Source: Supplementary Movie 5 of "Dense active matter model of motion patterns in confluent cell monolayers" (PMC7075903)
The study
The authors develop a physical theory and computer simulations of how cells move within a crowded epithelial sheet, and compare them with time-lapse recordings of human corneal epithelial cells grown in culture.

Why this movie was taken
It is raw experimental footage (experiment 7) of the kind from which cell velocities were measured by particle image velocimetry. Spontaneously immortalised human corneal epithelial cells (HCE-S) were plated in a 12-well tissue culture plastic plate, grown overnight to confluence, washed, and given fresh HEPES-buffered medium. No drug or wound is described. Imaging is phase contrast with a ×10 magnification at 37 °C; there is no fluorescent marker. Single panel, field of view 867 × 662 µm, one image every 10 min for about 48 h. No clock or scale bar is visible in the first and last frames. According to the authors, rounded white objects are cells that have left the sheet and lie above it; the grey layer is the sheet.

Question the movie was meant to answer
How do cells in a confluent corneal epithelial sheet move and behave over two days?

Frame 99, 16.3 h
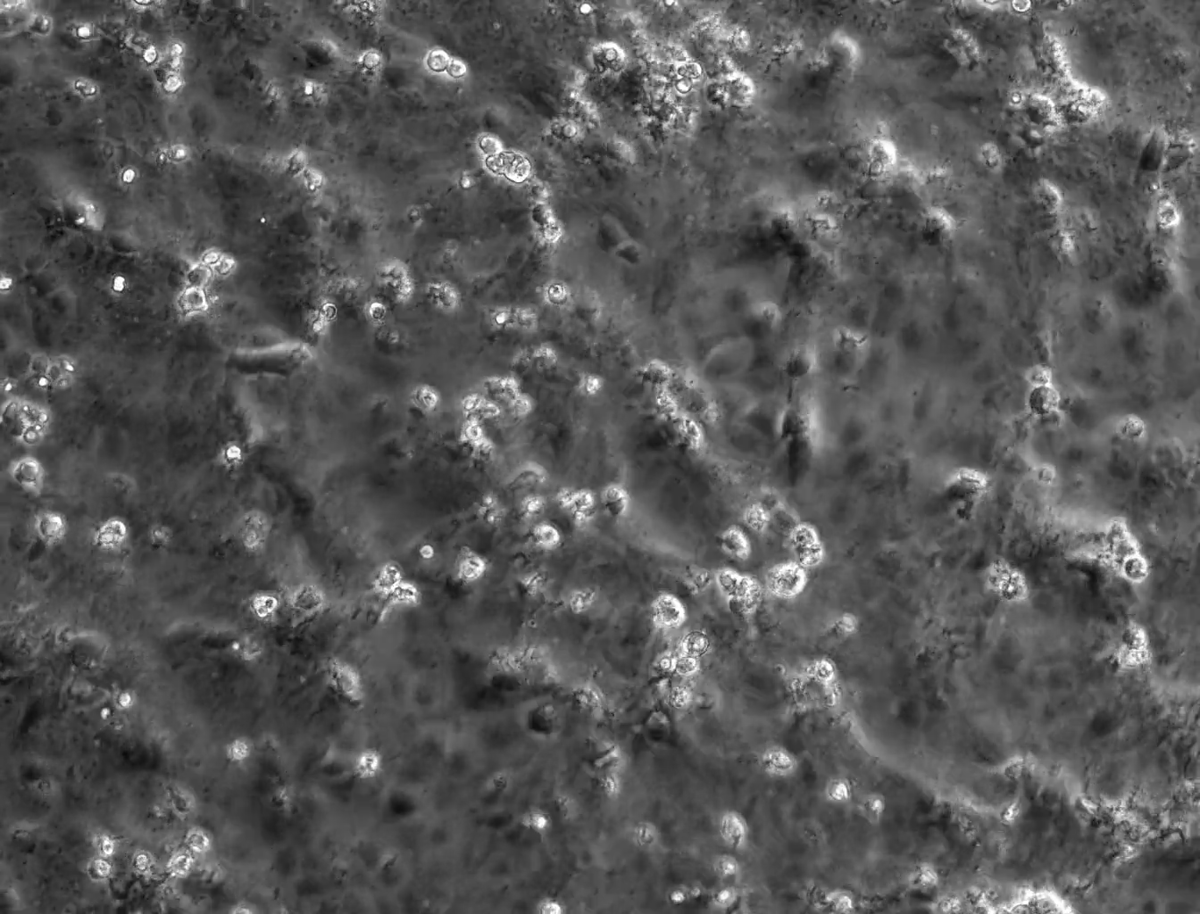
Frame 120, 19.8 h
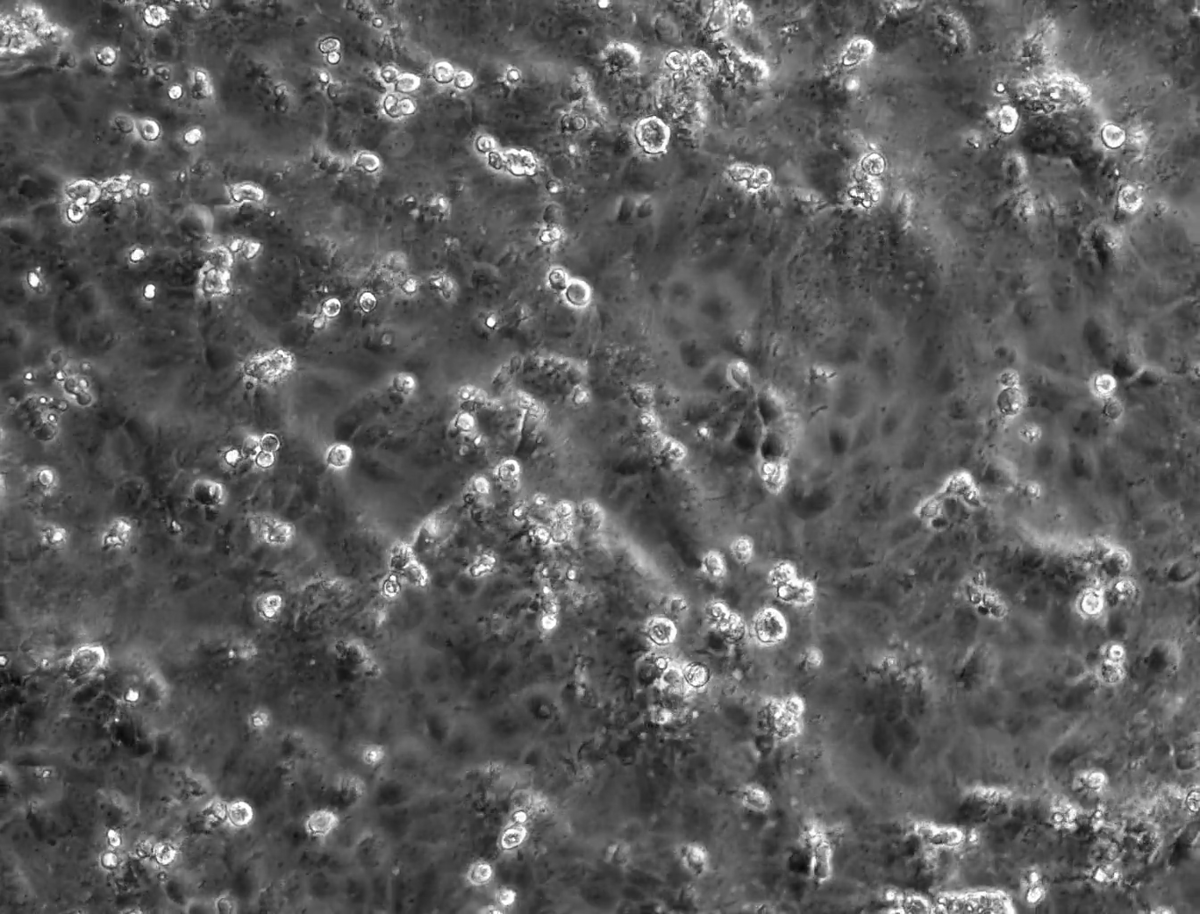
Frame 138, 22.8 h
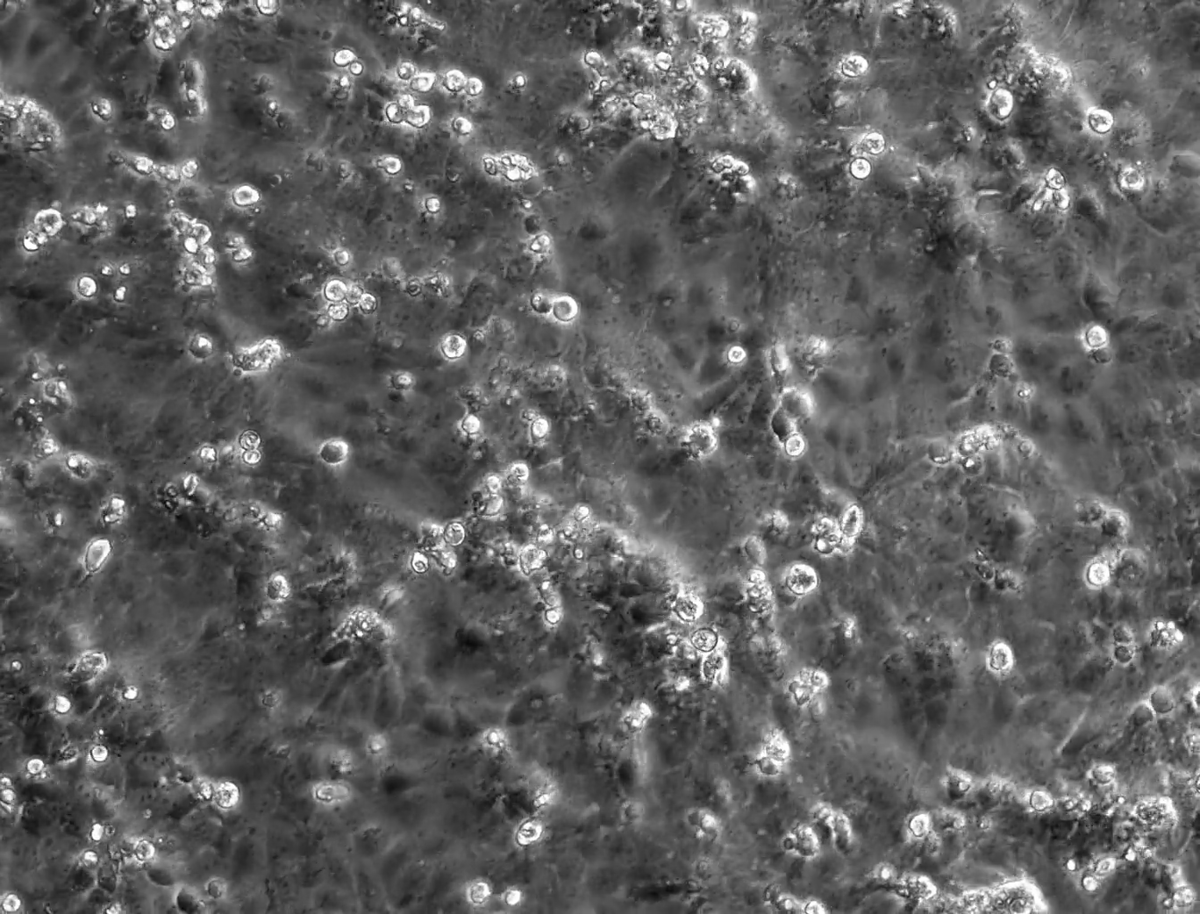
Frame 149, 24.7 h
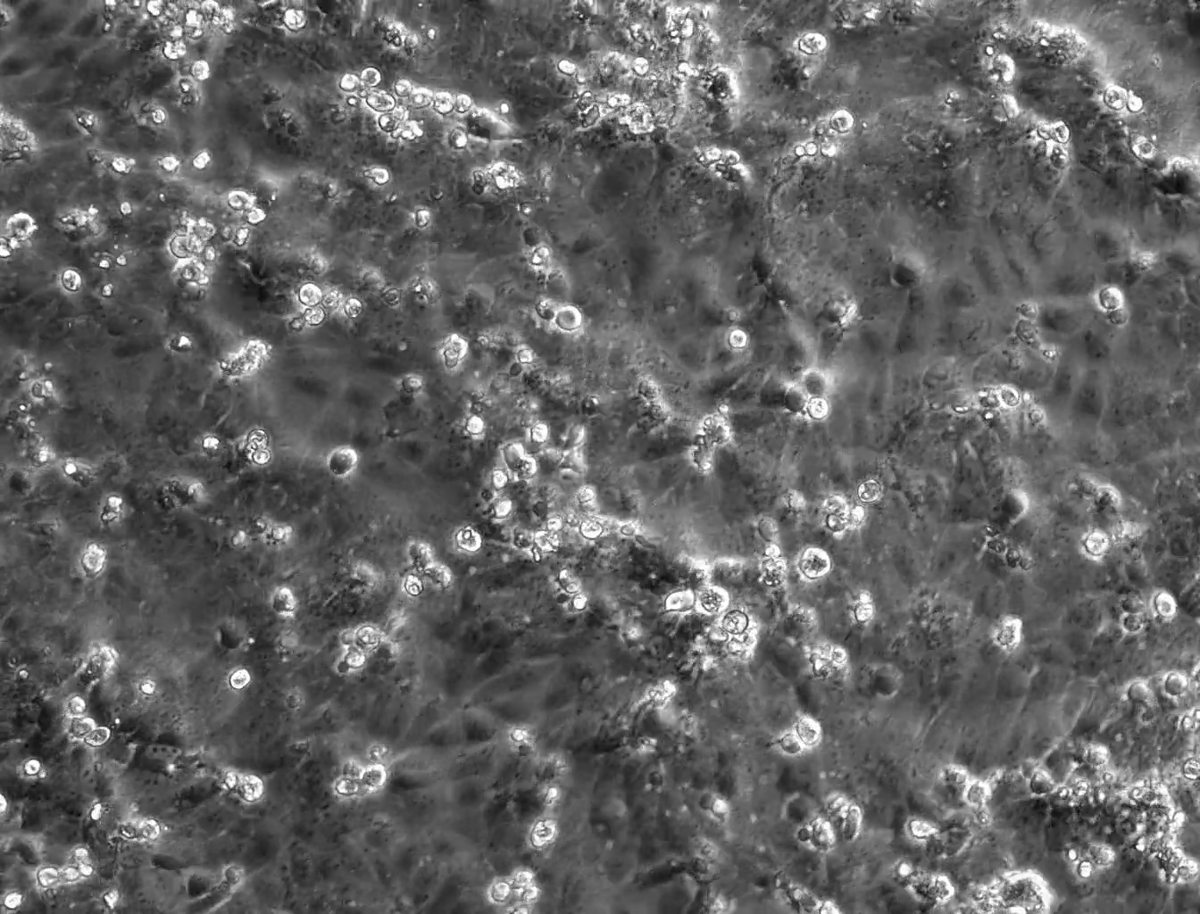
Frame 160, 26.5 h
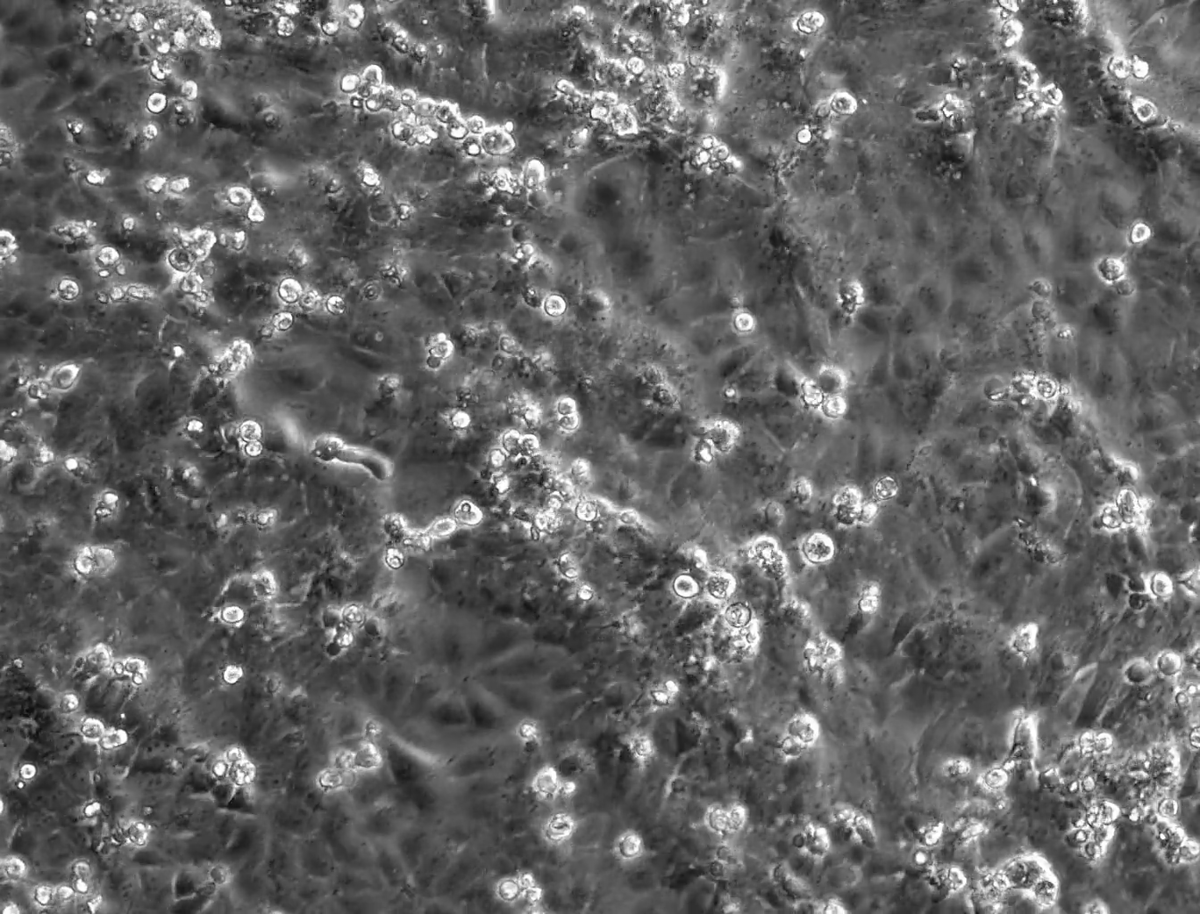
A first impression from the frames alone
One site in the sheet fails again and again for about 35 h. Seen: the dark fold of 13-16 h breaks into dark bodies and rounded cells at 18-20 h. A rounded group then stays there through the 20s and 30s. Striations converge beneath it at 39.3-41 h, a branched strand stands up at 42.3 h, and a vertical row of linked rounded cells remains to 48 h. On the contact sheets these events lie within very roughly 30-50 µm of one another. The notes describe each event separately. Inference: the sheet may keep a local weak spot, such as poor substrate grip, a seam between domains or a loose superficial flap, so loss recurs in place. Alternatively, the cells stuck there may themselves pull on the layer and seed the next failure.

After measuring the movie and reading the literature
Shed cells stay anchored where a fold broke
In one cell sheet, a fold broke into rounded cells that stayed stuck near the same patch for over a day, and a second line formed there later, but the patch did not lose clearly more cells than the rest of the sheet.

What fails comes first. The idea that this patch of the corneal sheet fails again and again, more than chance, is not supported. Rounded cells arrived there 24 times against a field average of 18.8, the 76th percentile, with an excess in 1 of 4 phases, and the ranking swings widely with the circle and cut-off used. The needed count of all folds in the field could not be made, because my detector missed the fold everyone can see. There is no second culture to test.

What is seen is one case in one dish. A dark vertical fold is clear by about 14-16 h. By about 21 h it has broken into dark bodies and rounded cells. A linked group stays for about 28 h, and attached dark bodies turn bright. At about 38-41 h striations converge on the group, near 42 h a vertical bright line stands through it, and a row of rounded cells remains. Between the two lines there is one continuing object, so the first reader's events are not all independent failures.

Do they share the same material? With two flow settings the fold's points end close to the later line, 5.5 and 8.1 um from its axis, against a median of 18.2 um for lines that merely stay in place on screen. A third setting with a small window loses the match, at 50.8 um; that setting is also the least consistent across the region. The authors themselves stopped such tracking before 10 h. The group stays within 30 x 32 um of its starting material, but a typical patch moves only 31 um in 26 h, so staying put is ordinary. The overlap is likely, not proven.

Cause is untested. The layer shortened across the line before both events, but longer windows weaken the first and the second is ordinary for this site over time. No inflow toward the group beyond chance precedes the second line, and motion is outward afterwards. Loss recurs weakly across the whole field, but broken tracks near clumps could produce that.

I favour, as inference, a fold that released a few cells which stayed fastened and mark the place, with ordinary loss and a later line at the same spot. A weak spot, a pulling group or coincidence each remain possible.

The passages and figures I read in the paper treat shed cells as counts and tracers. The nearest paper I opened reports shed cells that stay transiently attached. What is left is a single description of a long-kept group at an old fold.

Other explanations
(1) Fixed weak spot, seam or poor grip. For: overlap of fold and strand in 2 of 3 tracking settings; weak field-wide recurrence of arrivals, frames 90-140 against 228-289 (rho 0.26, p 0.0125). Against: excess loss at this site in only 1 of 4 phases; no correlation between adjacent windows (rho 0.06); tracks broken near clumps inflate recurrence. About 13%.
(2) The attached group pulls on the layer and seeds the second line. For: striations converge first; attached dark bodies round up. Against: inflow at frames 228-252 within the null (14th-41st percentile), outward motion at 252-265 (97th-99th at radii 29-58 um), outward also at 135-160 (91st-97th at 43-79 um); second shortening ordinary for the site over time. About 12%.
(3) Coincidence of unrelated events, salient because the patch is sparse. For: site and windows chosen afterwards; overlap lost with 1 of 3 tracking settings. Against: the group is continuous by eye. About 13%.
(4) Stage, focus or splice artefact. A check gives no large jump after frame 3 and no duplicates; focus was not measured separately. About 2%.

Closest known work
Nearest opened: PMC13621968 (in part): phase-white extruded MDCK cells float free or stay transiently attached. Same: rounded cells kept on a sheet. Differs: starvation wave, no fold or site recurrence in the passages read.
PMC11558136 (in part): confined aPKCi clusters detach collectively. Same: groups leave under mechanical mismatch. Differs: mixed cell lines, large clusters.
PMC10112887 (in part): simulated extrusion at localised stress. Same: loss tied to local mechanics. Differs: simulation, no repeat at one site in the passages read.
PMC7283219 (in part): time-lapse of cultivated corneal sheets, jamming and stratification; no fold or retained cells in the passages found.
PMC7810754, PMC11378474: search abstracts only.
Left as new: only a single description, a shed group kept for about 28 h at an old fold with a later line beside or over it.

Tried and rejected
Line detector for fold recurrence: failed its positive control (visible fold at frame 96 only 26th percentile), not used. Field-wide arrival recurrence: low power, since 20 injected sites raised rho only from -0.107 to 0.07 (p 0.28). Area strain: no exceptional compaction while either line formed; expansion at 130-160 (97th percentile). Radial flow: no inflow beyond the null before the strand. Bright-area gain includes cells carried in; tracked arrivals include track fragments. Small-window flow loses the overlap. A check crashed on memory and was rerun as a check. Whole-field view gave no count of other folds. Could not be run: counting all folds, an independent culture, wash-off, traction, vinculin or E-cadherin stain.

